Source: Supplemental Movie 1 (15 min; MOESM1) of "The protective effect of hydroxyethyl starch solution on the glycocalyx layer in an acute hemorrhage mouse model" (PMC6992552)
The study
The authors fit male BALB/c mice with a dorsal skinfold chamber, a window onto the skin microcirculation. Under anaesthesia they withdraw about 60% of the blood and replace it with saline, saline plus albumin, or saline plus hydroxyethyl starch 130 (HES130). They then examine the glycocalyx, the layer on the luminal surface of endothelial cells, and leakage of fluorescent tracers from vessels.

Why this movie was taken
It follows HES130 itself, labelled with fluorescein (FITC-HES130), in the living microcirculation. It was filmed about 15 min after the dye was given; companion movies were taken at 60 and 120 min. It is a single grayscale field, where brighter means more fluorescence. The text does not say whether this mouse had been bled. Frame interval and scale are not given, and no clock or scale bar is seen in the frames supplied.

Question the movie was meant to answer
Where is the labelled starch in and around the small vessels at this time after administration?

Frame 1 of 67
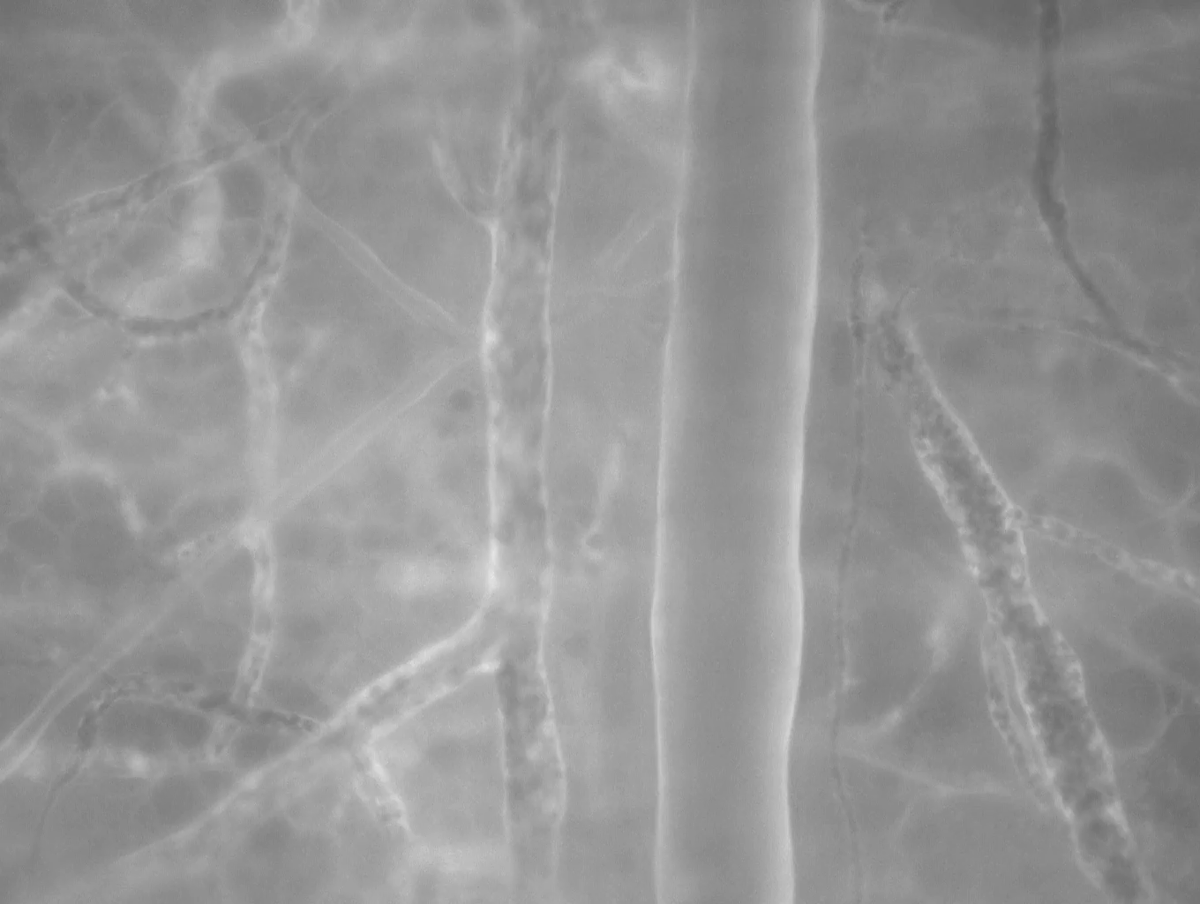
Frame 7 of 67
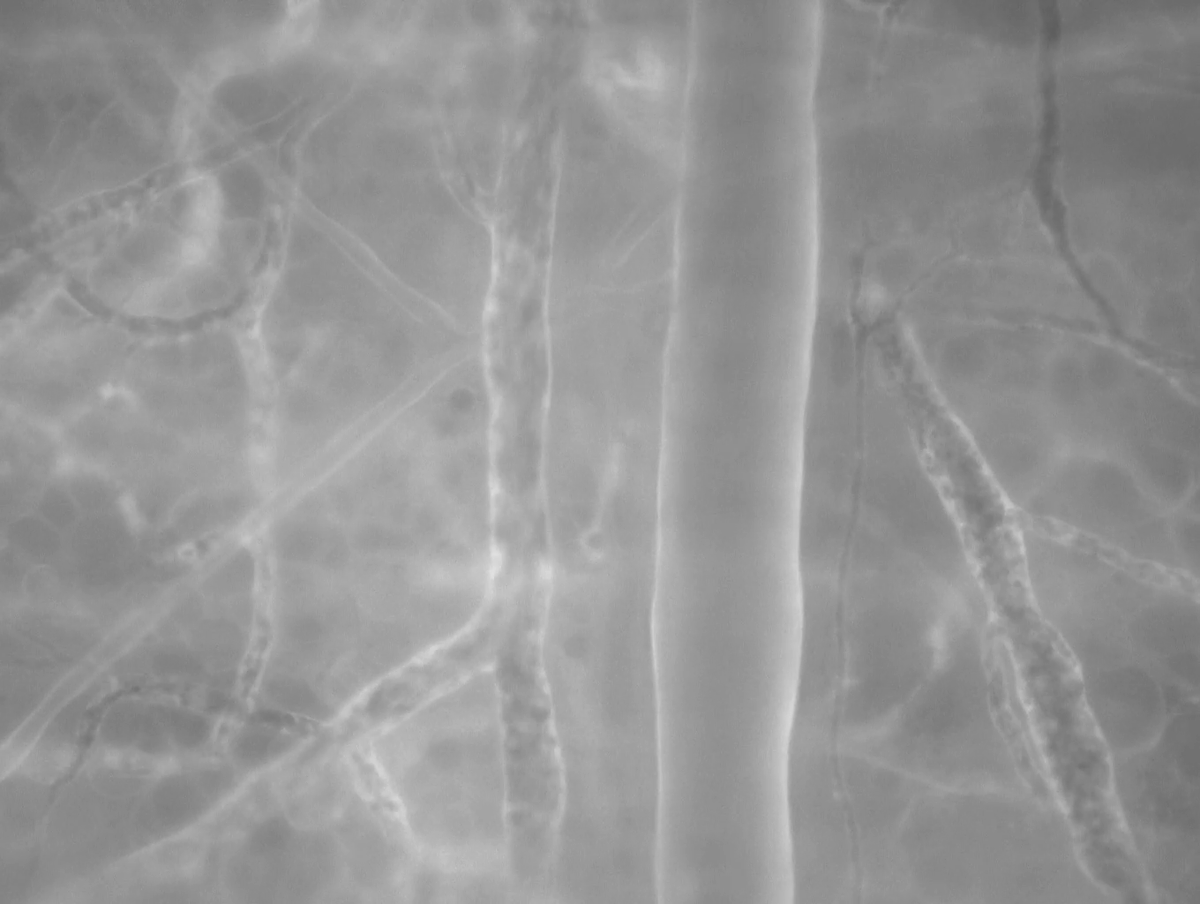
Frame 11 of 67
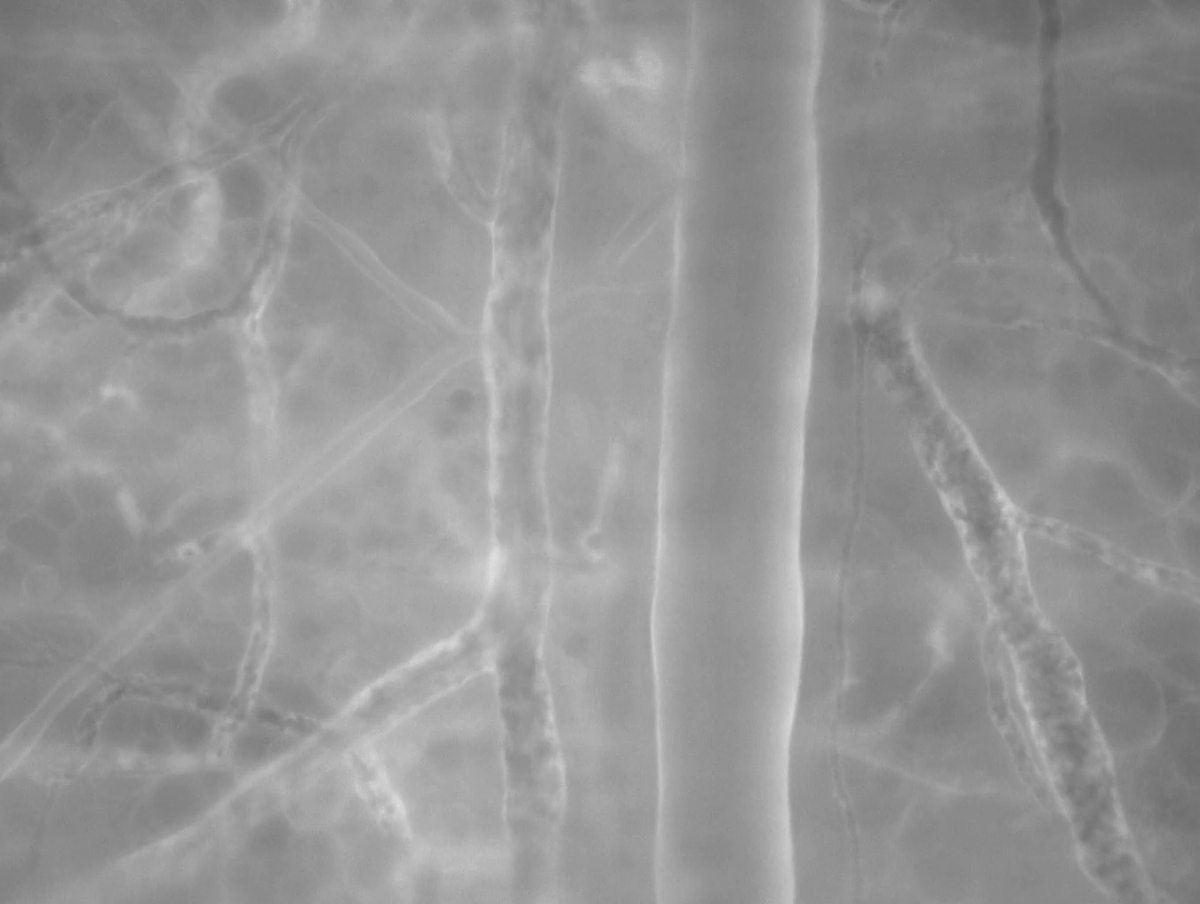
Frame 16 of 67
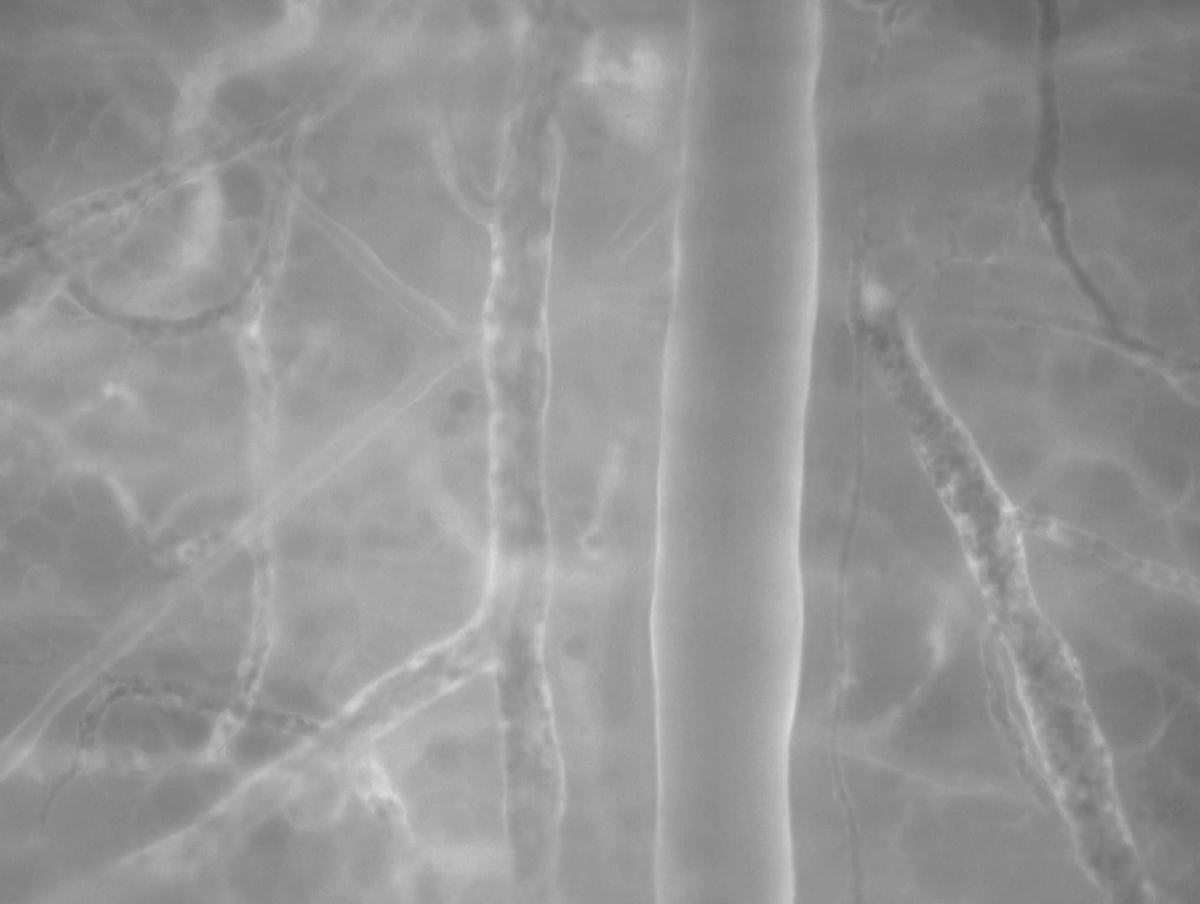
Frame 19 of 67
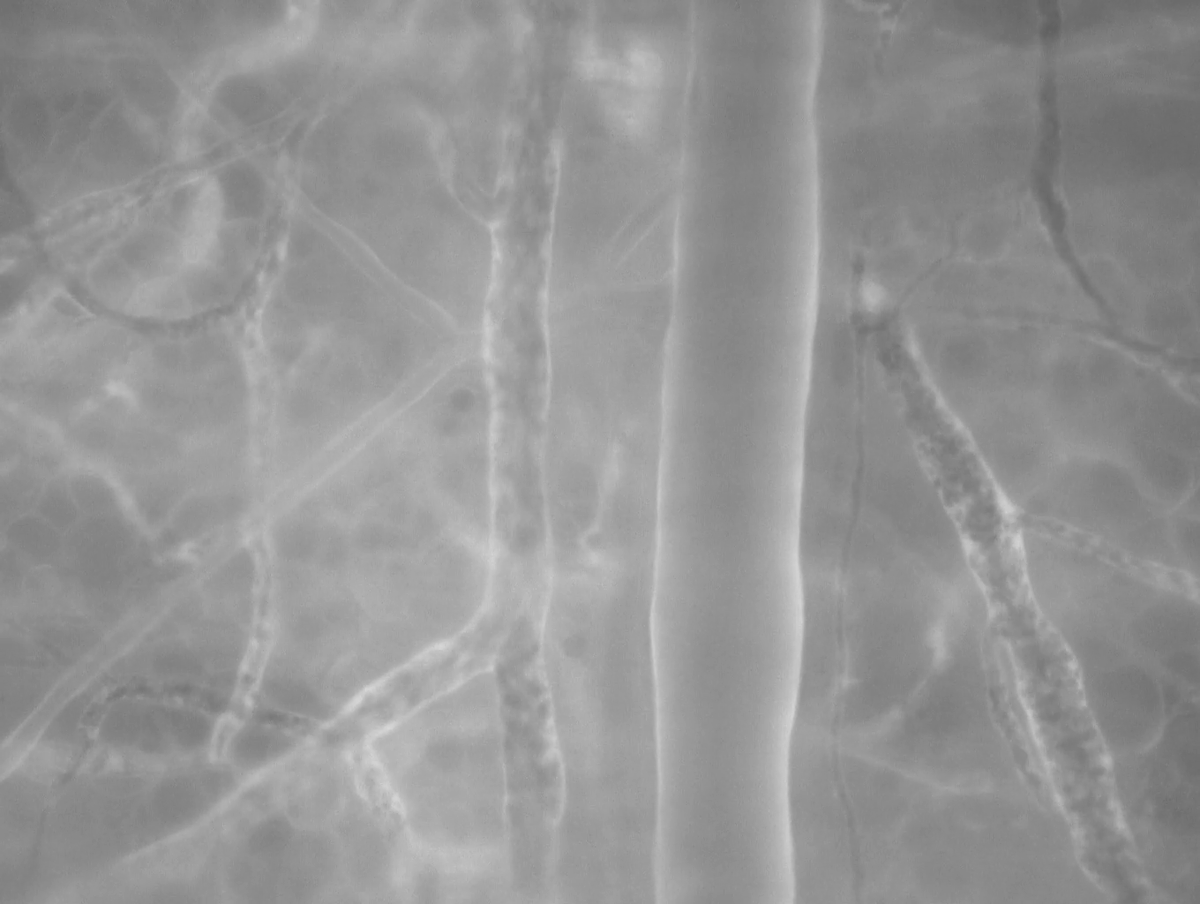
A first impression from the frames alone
Starch-bright margins of the widest vessel stay continuous while the venule's wall beads come and go. Seen: both margins of the widest vessel are sharp, smooth and unbroken in every sampled frame, without a growing halo. The bright beads on the branching vessel's wall shift as cells pass. Known: red cells move away from the wall in fast-flowing vessels and leave a plasma layer, and large polymers can be held up at the glycocalyx. Inference: the steady rim could be a cell-poor plasma sleeve, starch held at the endothelial surface, or both. The difference from the venule may mean only that flow is faster here. Widefield fluorescence cannot decide, yet this is the central question of the movie.

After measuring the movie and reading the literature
Steady bright vessel edge: plasma or stuck starch?
In one mouse the widest vessel keeps a smooth bright edge while a slow vein's edge flickers as cells pass; faster flow past a thin plasma layer can explain this, but these films cannot rule out labelled starch held on the wall.

The cause of the bright edge cannot be settled here. Stopping flow in the wide vessel, true dye washout, glycocalyx removal or a second plasma tracer would be needed, and none is available. All three movies show one field in one mouse, so counts are one wide vessel and one venule, two walls each.

What is seen holds up. Across 67 frames without drift or saturation, both walls of the widest vessel kept a positive rim in the measured segment, varying 7-10%; both venule walls varied 20-23%. Along the whole length only 0.6% of left-side samples lacked it. The venule rim fluctuates deeply but almost never disappears, so 'come and go' is too strong. Flow in the venule's lower trunk and branch converges on their junction, as in a venule, although fast flow could alias.

Fast flow is enough to explain the contrast. Cells can be followed in the venule but not in the wide vessel. Averaging eight venule frames brings its wall close to the wide vessel's single-frame steadiness. This shows sufficiency, not cause. Steadiness therefore says little about whether starch is bound.

Change over time gives mixed evidence. The wide vessel's rim fell to 0.57-0.65 at 60 minutes and 0.31-0.42 at 120. The cell-plasma modulation in seven of seven vessels fell to 0.26-0.58 at 120, so the wide rim shows no clear retention. But venule rims at 60 minutes stayed at 0.72-1.08, above the venule proxy of 0.59-0.68, on four of four segments. That goes against a pure plasma reading. Static-tissue fluctuation and field brightness also fell, so exposure, display or bleaching may contribute. Figure 7, with another starch, shows tissue signal rising or level, unlike the tissue here.

Two possible natural controls are weak. A narrow cell-packed vessel had almost no rim, and one of four wall segments of a slow vessel lost and partly regained it; neither is a known arteriole.

The source paper already reports the bright inner wall in this movie and at 120 minutes and reads it as starch at the endothelium. Its best support is Figure 8, where dextran lacks the rims that HES70 shows. The same group's later FITC-HES130 work and isolated rat aorta also support some wall association.

Verdict: a real, published feature. A plasma layer is the likelier main source at about 55%, with bound starch at about 30% and edge optics contributing. What is left as new is a small measurement: steadiness alone does not indicate binding.

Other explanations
1) Starch held at the endothelial surface as a substantial part: about 30%. For: continuous rim; venule rims declining less than the proxy at 60 min; Fig 8 dextran comparison, and rims in NS and NS-A but not NS-V at similar haematocrit; FITC-HES130 on isolated rat aorta; immunoelectron label. Against: rim nearly absent in one narrow cell-packed vessel at all times (1.2-1.5, then about 0), and 1 of 4 wall segments of a slow vessel lost its rim at 60 min and partly regained it (25.0, 1.2, 6.1). Both are weak: these are not known arterioles, the authors claim arterioles only, and focus or cell packing may matter.
2) Widefield edge optics and haemoglobin absorption as sole cause: about 12%; contributes in any case. For: left edge near tissue level at 120 min. Against: at 15 min 25-49 grey levels above tissue.
3) Drift or focus within a movie: rejected, <=0.3 px.
4) Bleaching or changed settings between movies: not excluded. Fig 7 shows interstitial HES70 rising or level from 15 to 90 min in all groups, yet a tissue patch here fell 169 to 99; a different tracer, but it warns against reading the raw fall as washout.

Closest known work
Nearest: PMC6992552 (opened), same movie and same bright inner wall, read as HES130 at the wall; no venule comparison or measurement. PMC9870981 (passages opened): same group, FITC-HES130 at inner walls at 60 min in groups without HES130 infusion, uniform after it, plus immunoelectron microscopy; no fluctuation analysis in passages read. PMC8140106 (passages opened): FITC-HES130 enriched on isolated rat aortic endothelium (9.0 against 1.5 for fluorescein); no flowing blood. PMC5864934 (passages opened): cell-free plasma layer in about 35 um arterioles and its dependence on glycocalyx; no starch. PMC4621848 (passages opened): cell-free layer width fluctuates with passing cells; theory. PMC5538239 (abstract only): glycocalyx depth varies over tenfold between methods. Left as new: only the measured steadiness contrast and its dependence on frame averaging, in one field.

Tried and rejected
Drift, saturation and focus jumps. Left wide-vessel traces at 60 and 120 min in a check jumped to tissue and are not used; redone in checks. My earlier claim that the rim fell at least as much as plasma is withdrawn: seven vessels give 0.26-0.58, so the wide rim is only within range, and venule rims fell less at 60 min. Treating the cell-packed and slow vessels as natural controls is downgraded, since they are not known arterioles. Wide-vessel flow direction and absolute scale are not measurable. Lumen brightness as plasma measure rejected (cell absorption, unknown offset).

